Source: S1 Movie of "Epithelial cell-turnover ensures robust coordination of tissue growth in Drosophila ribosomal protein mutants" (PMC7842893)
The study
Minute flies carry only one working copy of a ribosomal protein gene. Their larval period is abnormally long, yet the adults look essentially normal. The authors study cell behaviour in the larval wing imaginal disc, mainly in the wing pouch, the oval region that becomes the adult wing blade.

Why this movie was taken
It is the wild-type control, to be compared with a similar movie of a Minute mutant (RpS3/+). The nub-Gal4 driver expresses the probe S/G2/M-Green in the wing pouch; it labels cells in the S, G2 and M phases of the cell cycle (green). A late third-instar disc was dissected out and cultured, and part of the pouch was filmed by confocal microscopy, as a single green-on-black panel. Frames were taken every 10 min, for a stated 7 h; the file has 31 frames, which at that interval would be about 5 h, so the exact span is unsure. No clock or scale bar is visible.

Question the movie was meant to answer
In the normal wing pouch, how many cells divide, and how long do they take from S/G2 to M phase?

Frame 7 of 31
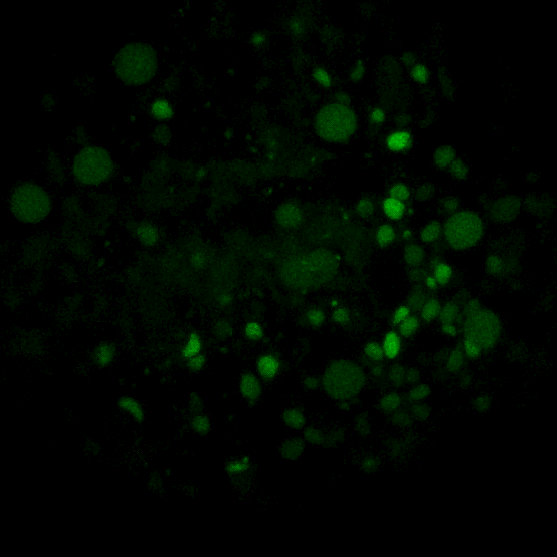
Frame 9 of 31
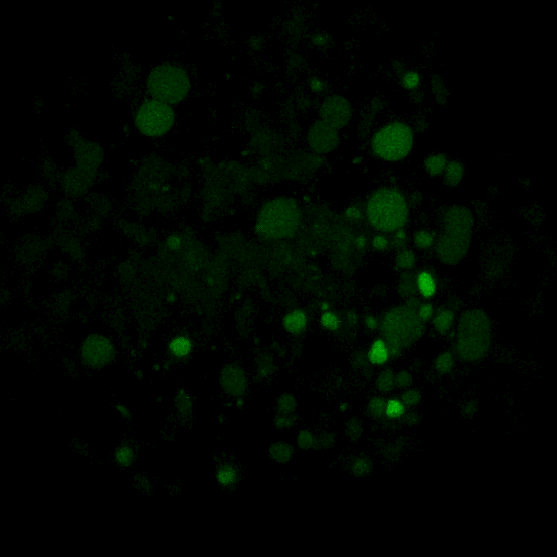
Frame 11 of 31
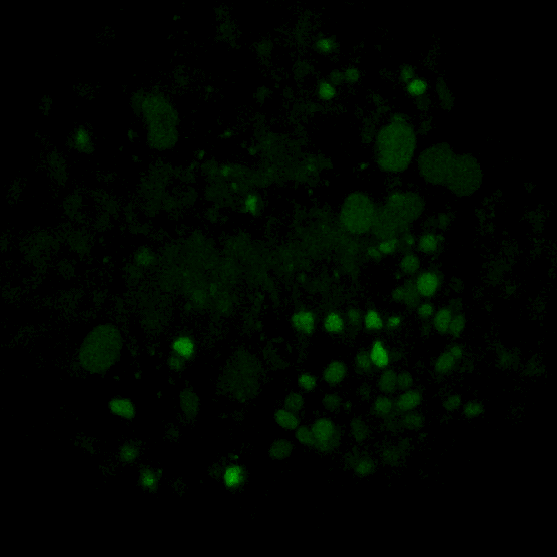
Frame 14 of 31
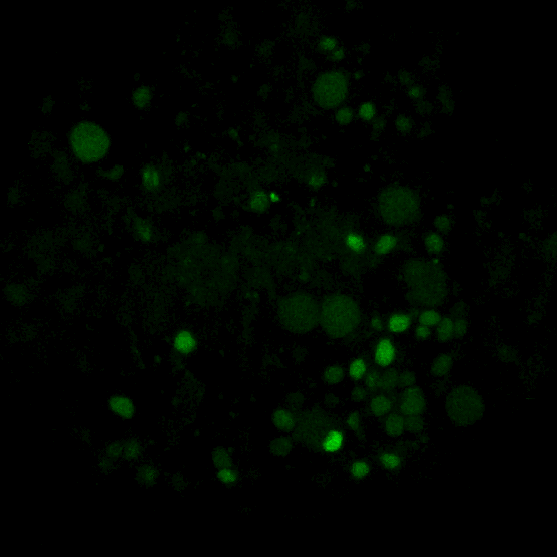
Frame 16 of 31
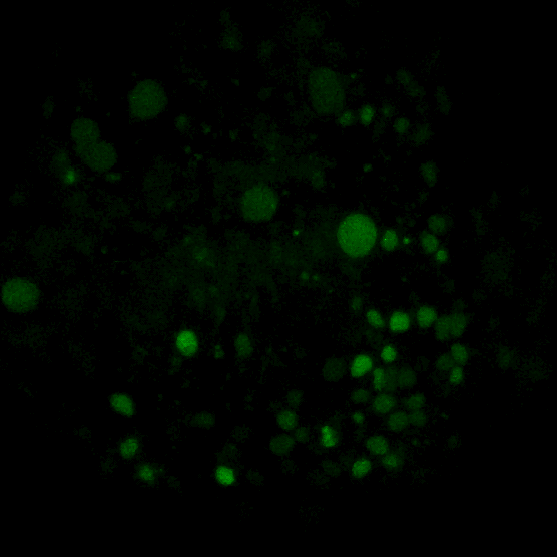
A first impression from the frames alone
A mitotic relay: about five cells divide back to back at the same two neighbouring positions. Seen: one sphere at this site is round in frames 8-10. As it dims and elongates in frame 11, the compact nucleus touching its left side becomes a sphere (11-12). As that fades in frame 13, a compact nucleus on the right becomes a sphere (13-14, dim and two-lobed by 15). A swollen nucleus on the left then becomes the bright sphere of frames 16-18. As that elongates in 19, its right neighbour has become a broad body. Entries therefore alternate left and right at roughly 2-3 frame intervals, and another sphere forms near the same place in frames 26-28. The earlier notes described these cells singly. Inference: division or exit of one cell may help the next one enter (freed apical space, stretch, or a signal), or cells may queue for apical room; a local patch late in G2, or chance in a field with about 60 entries, also fits. The site was picked after the fact.

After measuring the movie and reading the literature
Five neighbouring divisions in turn, probably chance
In one small patch of one fly wing disc, 5 of 62 catalogued cells round up to divide one after another, but neighbouring divisions in that film, and in one mutant film, follow each other no more often than shuffled ones, so the run is probably a coincidence noticed afterwards.

No test of cause could be run: there is no membrane marker, z-stack, perturbation or second wild-type disc. What follows concerns timing and position only.

In the wing pouch nuclei sit at many depths; a cell about to divide brings its nucleus apically, rounds up, divides and sinks back (established; PMC7615048). With this probe a compact bright nucleus opens into a dimmer sphere for 2-3 frames, then elongates and fades.

The first reader noticed five such spheres in succession at one place. They are there: 5 of 62 catalogued entries, from five distinct nuclei, at frames 8, 11, 13, 16 and 19, alternating left and right. Successive centres are 30-50 px apart, about a sphere's width. They occupy about four places in a small patch, not exactly two, and the sphere of frame 26 breaks the rhythm. Saturation, repeated frames and drift do not explain them.

Does one division help the next? If it did commonly, close pairs 2-3 frames apart should be too frequent. They are not: 11 against 14.1 expected within 60 px, with a longest chain of 5 against 4.4. Forbidding overlapping spheres leaves this unchanged. When a quarter of entries were made to trigger a neighbour, the shuffle test noticed in 73% of trials, so a widespread relay would probably be seen.

One measurement goes against me. A search fitted to the exact pattern, unbroken gaps of 2-3 frames in circles of 30-36 px, finds the run of five unusual (p 0.02-0.04). With slightly larger circles, or gaps of 2-4 frames, it is mostly unremarkable (p 0.05-0.55). Since the site suggested these settings, I read this as selection, but a local relay is not excluded.

The RpS3/+ movie, with 89 less certain entries, has no such run (p 0.53 or more) and no excess of delayed close pairs.

A weaker lead: wild-type cells within 80 px enter together less often than expected (9 against 16.2, p 0.011), and pairs at 50-80 px are commoner after 2-5 frames (43 against 31.8, p 0.014). These bins were chosen after inspection, and RpS3/+ shows the opposite for simultaneous entries (47 against 35.3) and nothing for delayed ones.

The source paper reports only division numbers and S/G2-to-M time. Crowding effects on mitotic entry in this tissue are published, as is a true mitotic wave in the notum. The sequence is real; the relay is not supported.

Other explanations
1. Exit of one cell licenses its neighbour (freed apical space, stretch or signal), at least locally: about 8%. For: alternation, even gaps, p 0.02-0.04 in the tightest fitted search. Against: no population excess of close pairs at 2-3 frames in either genotype; parameters post hoc.
2. Spacing rule, nearby cells avoid entering together: about 7%. For: wild-type pairs under 80 px within 1 frame 9 vs 16.2 (p 0.011; strict 8 vs 13.5, p 0.04); pairs at 50-80 px and 2-5 frames 43 vs 31.8 (p 0.014; strict p 0.009). Against: bins chosen after viewing the table in a check, uncorrected; RpS3/+ goes the other way (47 vs 35.3 simultaneous, p 0.017) and its delayed bin is flat (56 vs 51.3, p 0.23).
3. Real hotspot of late-G2 nuclei: about 5%. It is the busiest patch (8 entries within 45 px), but jittered-position nulls give p 0.28, 0.13 and 0.04 at 40, 60 and 90 px.
4. Same sphere moving, or focus change: very unlikely for A-E, since each next precursor is visible beside the preceding sphere or before it ends.

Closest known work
PMC7615048 (opened, passages) is nearest: in wing disc, nuclear crowding slows G2 nuclei reaching the apical surface and so delays mitosis; basal return of other nuclei makes space. Same tissue, same queueing idea. Not in the passages read: measured timing of one neighbour's mitosis after another's. That would be the only new part, and it is not established here.
PMC7342018 (opened, passages): mechanics and nuclear density alter mitotic nuclear movement in wing disc; no neighbour order in those passages.
PMC8933001 (opened, passages): real mitotic wave among sensory precursors in fly notum through inhibitory contacts; G2-arrested specialised cells, reproducible direction.
PMC7617330 (opened, passages): density holds epithelial cells in G2 through E-cadherin and Wee1, in cultured monolayers.
PMC3808387 (not opened, abstract): stretch raises wing disc proliferation.
PMC7538155 (not opened, abstract): apical nuclear crowding in zebrafish retina.

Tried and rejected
Automatic size detection also marked compact nuclei and haze, so wild-type entries were curated by eye, by an observer who knew the claim. The RpS3/+ list (89 entries) was vetted from 143 automatic candidates plus additions from the frames; that disc is crowded and drifts, so its centre is likely under-counted. Drift correction changed no conclusion. The distance-by-lag table gave the spacing lead; RpS3/+ did not agree. Hotspot test not significant except against 90 px jitter. The fitted run search was repeated with the no-overlap rule, four radii and two gap ranges.

